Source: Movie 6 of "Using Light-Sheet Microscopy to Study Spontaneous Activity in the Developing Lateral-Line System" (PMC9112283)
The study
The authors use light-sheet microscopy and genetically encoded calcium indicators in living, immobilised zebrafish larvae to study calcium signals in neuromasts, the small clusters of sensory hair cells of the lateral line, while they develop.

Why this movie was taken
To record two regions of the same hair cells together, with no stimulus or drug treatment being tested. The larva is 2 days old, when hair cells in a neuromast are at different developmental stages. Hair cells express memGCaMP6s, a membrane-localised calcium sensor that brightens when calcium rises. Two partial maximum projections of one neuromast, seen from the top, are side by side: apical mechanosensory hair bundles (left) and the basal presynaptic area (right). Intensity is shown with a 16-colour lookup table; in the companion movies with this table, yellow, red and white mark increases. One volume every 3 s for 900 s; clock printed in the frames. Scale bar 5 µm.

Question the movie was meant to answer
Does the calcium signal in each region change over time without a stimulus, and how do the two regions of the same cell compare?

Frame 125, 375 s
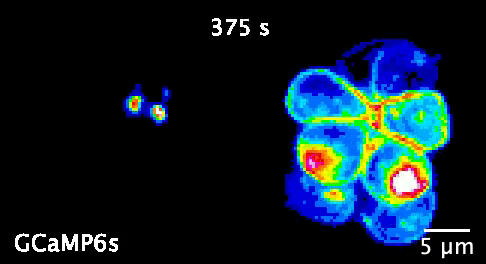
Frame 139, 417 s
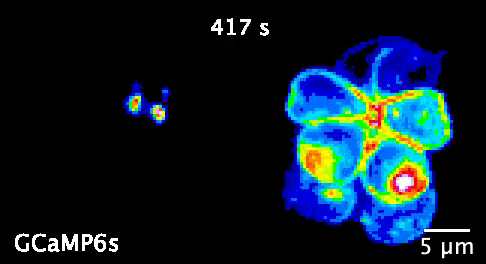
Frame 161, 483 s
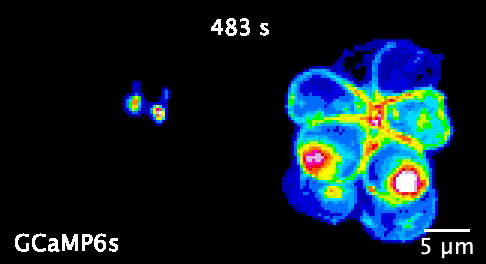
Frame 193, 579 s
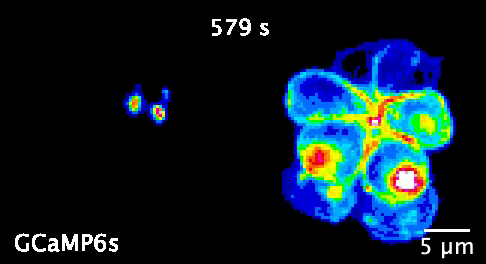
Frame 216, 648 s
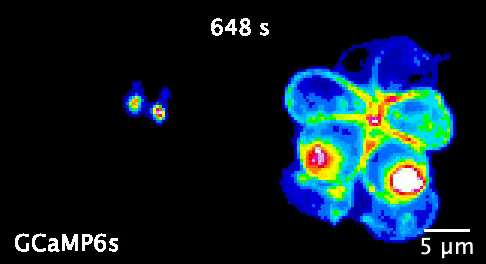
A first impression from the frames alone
A thin protrusion appears to grow from a dim, probably immature hair cell. Seen: the dim cell's outer edge is blunt at the start. A small corner appears there around 282 to 375 s, becomes a point by 417 s, and is a thin process roughly 1 to 2 µm long (by eye) by about 618 to 720 s. It changes shape afterwards and persists to the end. The notes do not mention it. Inference: a filopodium-like basal projection, possibly searching for an afferent or a neighbouring cell. I recall dynamic basal projections being described in immature lateral-line hair cells, but have not checked this here. Its presence would support dimness meaning immaturity rather than only low expression.

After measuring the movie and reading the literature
Faint hair-cell projection becomes visible; growth unproven
In one dim, possibly very young hair cell, a thin faint arm becomes visible during the 15-minute movie, but whether it grew or was already there below the display cut-off cannot be tested here, and such projections on young hair cells are already described.

What cannot be settled here comes first: whether the arm grew. That needs raw slices, and the movie paints everything below its lowest level black. There is one process, on one of four dim outlines at the rim, in one movie.

Young lateral-line hair cells are known to send out thin, restless projections from the base, which afferent endings follow to the right cell (Dow and colleagues). The first reader thought it saw one grow.

Something does appear. Following the lowest visible contour, the outer corner of the dim upper-right cell reaches 0.22-0.49 um beyond the smoothed body in frames 1-75, 0.94 um in 121-150 and about 1.5 um in 196-240, then 0.97 and finally 1.3 um. Four of five other rim sectors stay at or below 0.33 um. The fifth, the top rim, does not: it reaches 1.23 um late, where a faint lobe breaks up at the cut-off. Lateral drift is at most 0.2 px. The cell body was dimming when the process appeared, though it brightens late.

Several results count against simple growth. In 17 of 300 frames a piece is detached, so part of the process can drop below the cut-off while present. The flank moves out by about 0.6 um, so cell movement or z-shift may contribute. And Figure 4B1, the same neuromast, hints at a faint arm about 2 um long at the same corner, with none in two equally magnified dark areas. That hint is weak: judged by eye near JPEG background, at a steeper angle than the movie's process in many frames, and in an undated panel. It looks like the first frames, but cell 4's spot is bright late too.

My reading: a real process, most likely a basal projection of the known kind, somewhat more likely already present and fainter at the start than newly grown. Seen: appearance and persistence in the display. Inferred: basal identity and the cell's stage; the paper stages cells by bundle, not dimness, and prints 'early' beside another dim cell. Untested: z-position, ownership by this cell, contact with an afferent. If it is a basal projection it would fit immaturity, since Dow found these only at early maturity and none in supporting or mantle cells; one process in four dim outlines cannot establish that dimness means immaturity.

The appearance repeats in none of four other movies. Movie 2 has thin rim processes from frame 1; six frames each of Movies 1, 4 and 5 show none; all use cytosolic sensors. The passages read by keyword in the paper and supplement do not mention protrusions. The finding is ordinary. The decisive check is raw slices at a low display threshold with an afferent label.

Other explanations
1) New outgrowth from a blunt edge within the movie (about 30%). For: stepwise reach; body not brighter when it first appears; level 2 near its base late. Against: the hint of an arm in Fig. 4B1; detached pieces. Untested without raw data.
2) Slow z-shift, tilt or cell movement bringing an existing process into the partial projection (contributes in about 40%; overlaps with the best explanation). For: flank moves out about 0.6 um; left dim lobe fills in, 0.54 to 1.24 levels; central junction brightens in the frames. Against: lateral shift <=0.2 px, which says nothing about z. Untested.
3) Threshold or noise with no structure (about 7%). For: the top rim's late breakup. Against: 4 of 5 other sectors quiet, persistence.
4) Process of another labelled cell beneath (about 15%). For: max projection, two dim outlines overlap at the top. Against: joins this cell's corner in most frames. Untested.
5) Mask or crop edge (<3%). Against: it is an intensity contour changing from frame to frame.

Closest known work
PMC4441055 (Dow, Siletti, Hudspeth 2015; opened): same organ, age and cell type. Nascent hair cells extend dynamic basal projections up to 15 um, from 41 +/- 25 min after rearrangement, at early but not later maturity, contacting mainly afferent terminals; none in supporting or mantle cells. Differs: actin-GFP and EM, 20-min intervals in the laser-scanning series, longer projections. Left as new: only one short process seen with a membrane calcium sensor every 3 s.
PMC5997450 (Dow 2018; opened by keyword): places dynamic basal projections at 5-15 h after mitosis.
PMC7806267 (Emx2, nascent-cell rearrangement and apical protrusions): abstract only; different structure.
PMC7612129 (functional development and regeneration): opening of the abstract only; no projections in that text.

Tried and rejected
Horizontal tip minus flank position (reached only 0.5-0.6 um late) understated the process because the flank moved and the process is oblique; replaced by distance from the opened body. Dating Figure 4B1 from spot intensity failed: boxes caught membrane, the spot signal is also high late, and the figure could not be loaded in Python; only a visual match remains. A wide dim-cell box suggested steady brightening because it included neighbouring membrane; a tighter box corrected this. Sub-threshold signal cannot be recovered. Movie 3 (supporting cells) was not opened.

